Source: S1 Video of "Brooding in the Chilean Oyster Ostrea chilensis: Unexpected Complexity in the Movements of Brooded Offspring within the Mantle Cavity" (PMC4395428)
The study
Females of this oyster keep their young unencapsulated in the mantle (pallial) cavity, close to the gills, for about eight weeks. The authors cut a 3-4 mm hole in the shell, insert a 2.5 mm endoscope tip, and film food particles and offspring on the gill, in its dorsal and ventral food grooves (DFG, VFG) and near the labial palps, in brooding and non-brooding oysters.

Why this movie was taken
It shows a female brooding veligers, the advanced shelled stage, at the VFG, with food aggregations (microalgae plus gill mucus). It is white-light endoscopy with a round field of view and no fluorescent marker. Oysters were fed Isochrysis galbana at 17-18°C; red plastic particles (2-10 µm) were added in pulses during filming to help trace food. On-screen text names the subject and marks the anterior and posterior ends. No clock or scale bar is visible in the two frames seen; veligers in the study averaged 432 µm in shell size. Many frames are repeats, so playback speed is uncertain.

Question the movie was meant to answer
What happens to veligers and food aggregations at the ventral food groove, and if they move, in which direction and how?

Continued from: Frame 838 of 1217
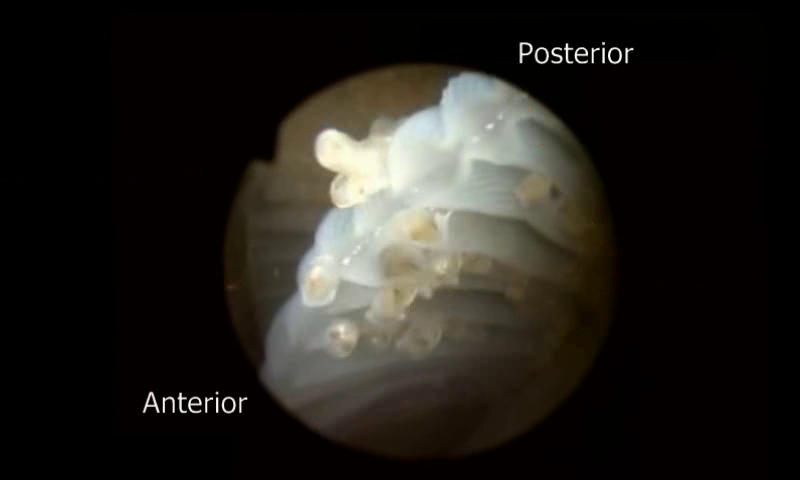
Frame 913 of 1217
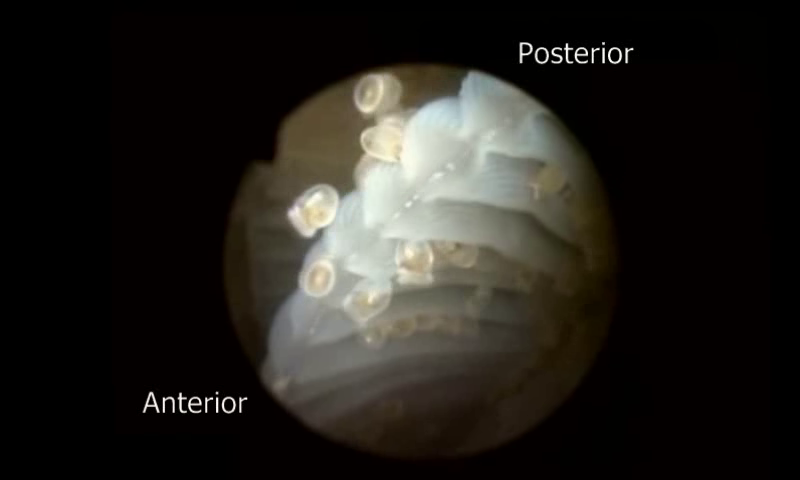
The ventral groove keeps its food cord moving anteriorly while traffic crosses over it. The label identifies the row of specks as food, so my reading of them as a mucus-bound string is now well supported. The row runs as a narrow line across the plical lobes, and the jammed veligers sit on the outer flank beside it, so food passes them rather than backing up.

One veliger from the plicae moves onto this line, travels anteriorly at about the cord's rate, slows, and ends at the marginal edge where an earlier one sat. The shared track fits ciliary traction through mucus. A furrow veliger follows toward the margin, though the deepest row stays put.

Other young only cross the groove. A pair from the furrows rides up over the margin, leaves it outward, then runs posteriorly between the demibranchs and is gone, several times faster than the cord. Another from the plicae lands on the jam, hides it for a while, and a lobed-ended veliger, probably with extended velum, then edges off outward and anteriorly. A jam member leaves posteriorly showing a clear shell ring. An oval veliger is left at the lobe, but the covering makes it uncertain that it is the same one as before. Neither velar beating nor uptake of the cord is resolved.

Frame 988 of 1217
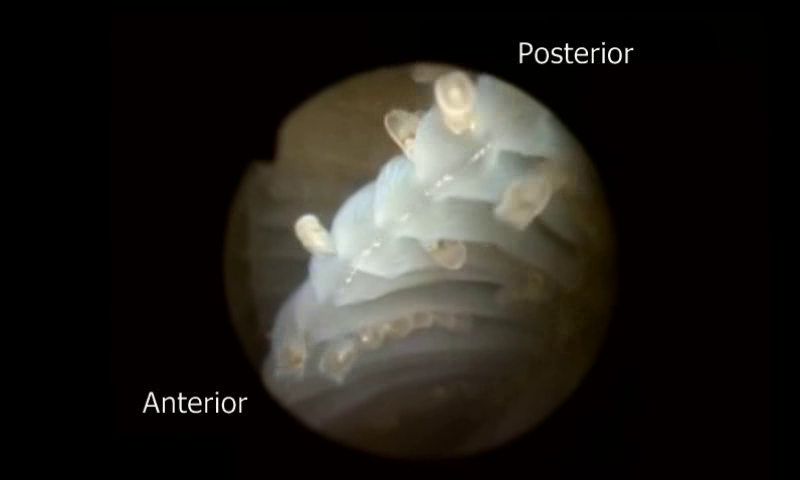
The ventral groove keeps its food cord running while most of the veligers around it clear away, so food transport does not depend on young riding alongside. The string of specks extends onto more anterior plical lobes, and new segments enter from the posterior end. The plicae shift slightly posteriorly meanwhile, so the cord is truly moving over them. A mucus string drawn by groove cilia would behave this way.

The jam has almost gone. Its hidden member emerges from behind a lobe, brightens as it turns edge-on, and rides the margin anteriorly at a slow, steady pace. Only the oval veliger stays lodged; its valves now appear gaped, with the opening against the gill, so the shell or soft parts may be anchoring it. The anterior pair also moves on, while most of the furrow row holds.

The outer lobed veliger drifts posteriorly along the margin and is lost there. A furrow veliger then moves to the groove, crosses the food cord without staying on it, shows a similar lobed end on the outer side, and runs posteriorly between the demibranchs and out of view. This is the crossing route seen before; swimming or a posterior current would fit. Another bright veliger arrives posteriorly. No uptake of the cord is resolved.

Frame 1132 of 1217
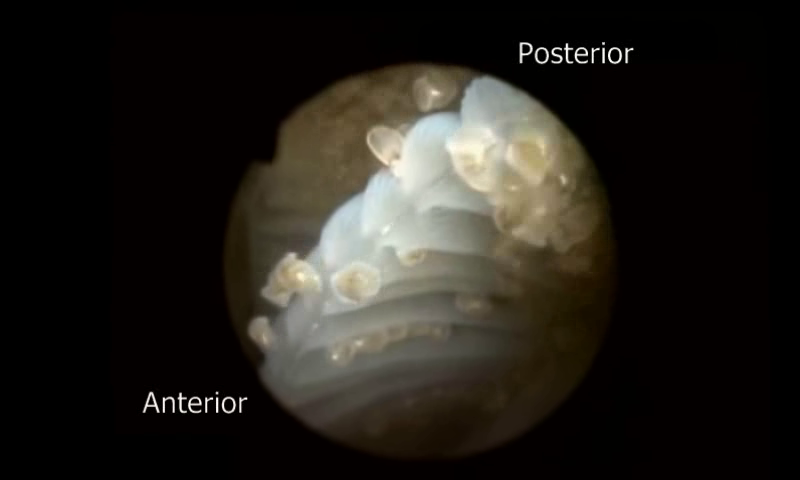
The ventral groove finishes carrying one stretch of food cord while the next load of veligers arrives. The string's trailing end slides anteriorly across the plical lobes, leaving the line behind it almost bare, and a lone bright speck follows the same track, about one shell length every 30 frames. The conveyor therefore keeps running when food runs short. The cord comes in segments, perhaps reflecting pulsed particle supply or patchy mucus binding.

The bright posterior veliger rides over the lodged oval one, clears it and continues along the margin at the speck's pace, which fits shared ciliary traction. Its lobed outer end is probably velum, so swimming may contribute. The oval veliger stays lodged even under this contact.

Early on, a veliger sweeps over the furrow pair, crosses the cord, spreads a lobed end outside the margin and runs posteriorly past the oval one, several times faster than the speck moves forward. The groove's cargo and this counter-stream thus pass side by side in opposite directions. Later, one of the two furrow veligers emerges and moves anteriorly toward the groove; the deep row holds. Late on, a cluster advances over the posterior lobes with translucent material between its shells, perhaps mucus or vela, and dim veligers show between the demibranchs.

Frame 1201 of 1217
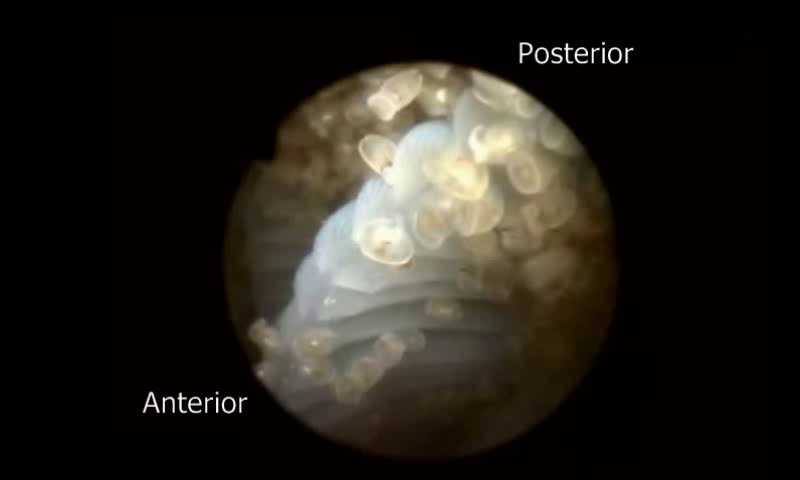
The ventral groove is now working under its heaviest load, as a dense batch of veligers floods in from the posterior end. The lead veliger still slides anteriorly over the plical lobes at a steady pace, and a bright speck ahead follows the same track somewhat more slowly. Shared ciliary traction through mucus remains the best explanation. Behind it the cluster sorts itself: some follow in file, while one shifts off the lobes and dims over the plicae.

Veligers also fill the space between the demibranchs, first as a few dim bodies and then as a crowd. Many young therefore travel or wait off the groove, possibly drawn in by pallial flow or swimming. One has a long body with a flared end, perhaps velum, but no beat is resolved.

The oval veliger stays lodged, and a furrow veliger turns in place until the leader nearly covers it. The plicae shift anteriorly, carrying the deep row with them, but the row also bows, its middle members moving onto the neighbouring fold. A gill shift alone would not bend it, so these veligers or the furrow beneath them are being reshaped as well.

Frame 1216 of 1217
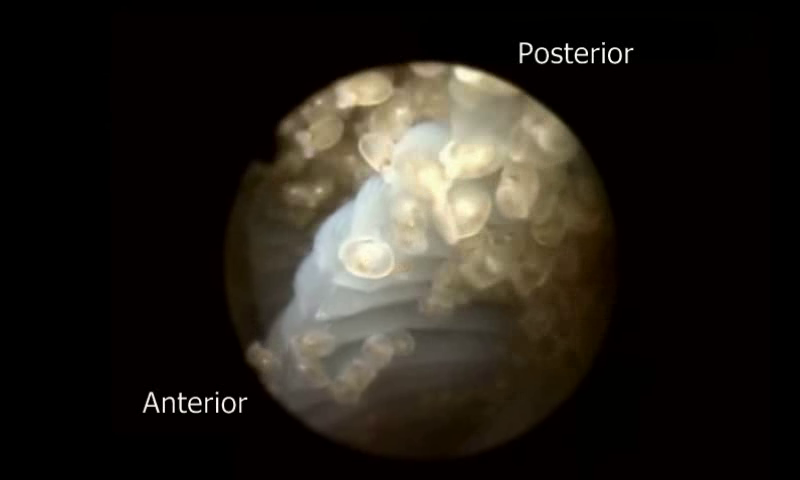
The ventral groove ends the movie still conveying, but only its lead veliger has a clear run. That veliger slides slowly anteriorly over the plical lobes and turns to show its whole shell rim, while the bright speck ahead creeps the same way. Behind it, shelled bodies turn and press together with little advance, so traction is probably being shared among crowded shells, as in the earlier jams. The oval veliger remains lodged.

Off the groove, a loose crowd spreads anteriorly over the posterior plicae and envelops the furrow veliger. Between the demibranchs, veligers with broad, lobed pale ends drift outward, while others flash past at the posterior end. Those lobes are probably extended vela, so swimming is plausible, though no beat is resolved. The deep row keeps its bowed shape, so the bend was not a passing effect of gill movement.

Overall, the movie shows food and veligers moving anteriorly along the same groove, most likely on ciliated mucus. Veligers also lodge, wait in furrows, or cross the groove and leave posteriorly along its outer side, and their feeding on the cord is never seen.

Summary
The brooding female's ventral food groove works as a conveyor toward the mouth end of the gill. It is probably driven by cilia pulling a mucus layer, though neither is resolved. No clock is visible, so times are frame numbers. Veligers began crowded on the margin (1), then moved anteriorly in file with small bright flecks among them (by 91). A local jam stalled them at 118, partly cleared by 142–181, and convoy movement followed (412–484). Near the first food label, a bright fleck passed under the label tip and on anteriorly (about 343–394). The gill folds drifted only slowly, and posteriorly, so they cannot explain the advance.

After a cut at 487, a clearer view showed plical lobes with specks advancing among veligers. The specks formed a row by 838, labelled food from about 847, and its trailing end passed anteriorly by 1132. An oval veliger sat lodged at a lobe before and after 838–880, when newcomers hid it, so it may not be one individual. Repeatedly, veligers crossed the groove and ran posteriorly along its outer side. Finally a dense batch arrived (1132–1216), crowding the posterior lobes and the space between demibranchs while the lead veliger still crept anteriorly.

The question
Veligers and food aggregations both move anteriorly along the ventral groove, on a shared track, about one shell length every 25–40 frames. The movie answers direction clearly: veligers at 91, 247 and 412–484, and food with veligers at 838–1132. It answers mechanism only partly. Specks cannot swim yet advance at rates similar to veligers on the same line (868–913, 1050–1132), while the plicae stay nearly still or shift the other way, which favours ciliary traction through mucus. Beating cilia, mucus and velar beating are never resolved, so swimming may contribute. Not every veliger follows the conveyor: some lodge, rest in furrows, or cross it and leave posteriorly. Their final destination and any feeding on the cord are not shown.

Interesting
1. Food passes a jam. The cord runs in the groove while jammed veligers sit on the outer flank beside it (838–988), so brood may crowd the margin without stopping maternal feeding. Moderately sure. Test: track cord speed and ingestion while varying brood density, or adding veliger-sized beads.

2. A counter-stream runs beside the conveyor. Veligers leave the groove, or sweep over the plicae and cross it, often showing lobed ends that are probably vela, then run posteriorly outside the margin several times faster than the cord moves forward (451–463, 544–562, 604–616, 751–769, 859–889, 946–979, 1018–1048). The route recurs too often for chance eddies. A companion film from the same study is titled for a female counter-current that disperses veligers toward the inhalant area, so a maternal current is the leading candidate, with or without swimming. The route is clear; its cause is moderately supported. Test: high-speed endoscopy comparing live veligers, ones with velar cilia arrested, and beads of matching size and density.

3. Some veligers keep fixed places, in a furrow row (487 to about 1132, before it bowed) or at a lobe, where one appears gaped against the gill (988), while other furrow veligers move to the groove. A companion film shows veligers moving along the principal filaments to the ventral groove, so furrows are also a feeder route. The holding sites may be for resting or feeding, or simple trapping; their purpose is a guess. Test: follow marked veligers over longer, clocked recordings and measure fluorescent algae in the guts of lodged and travelling young.

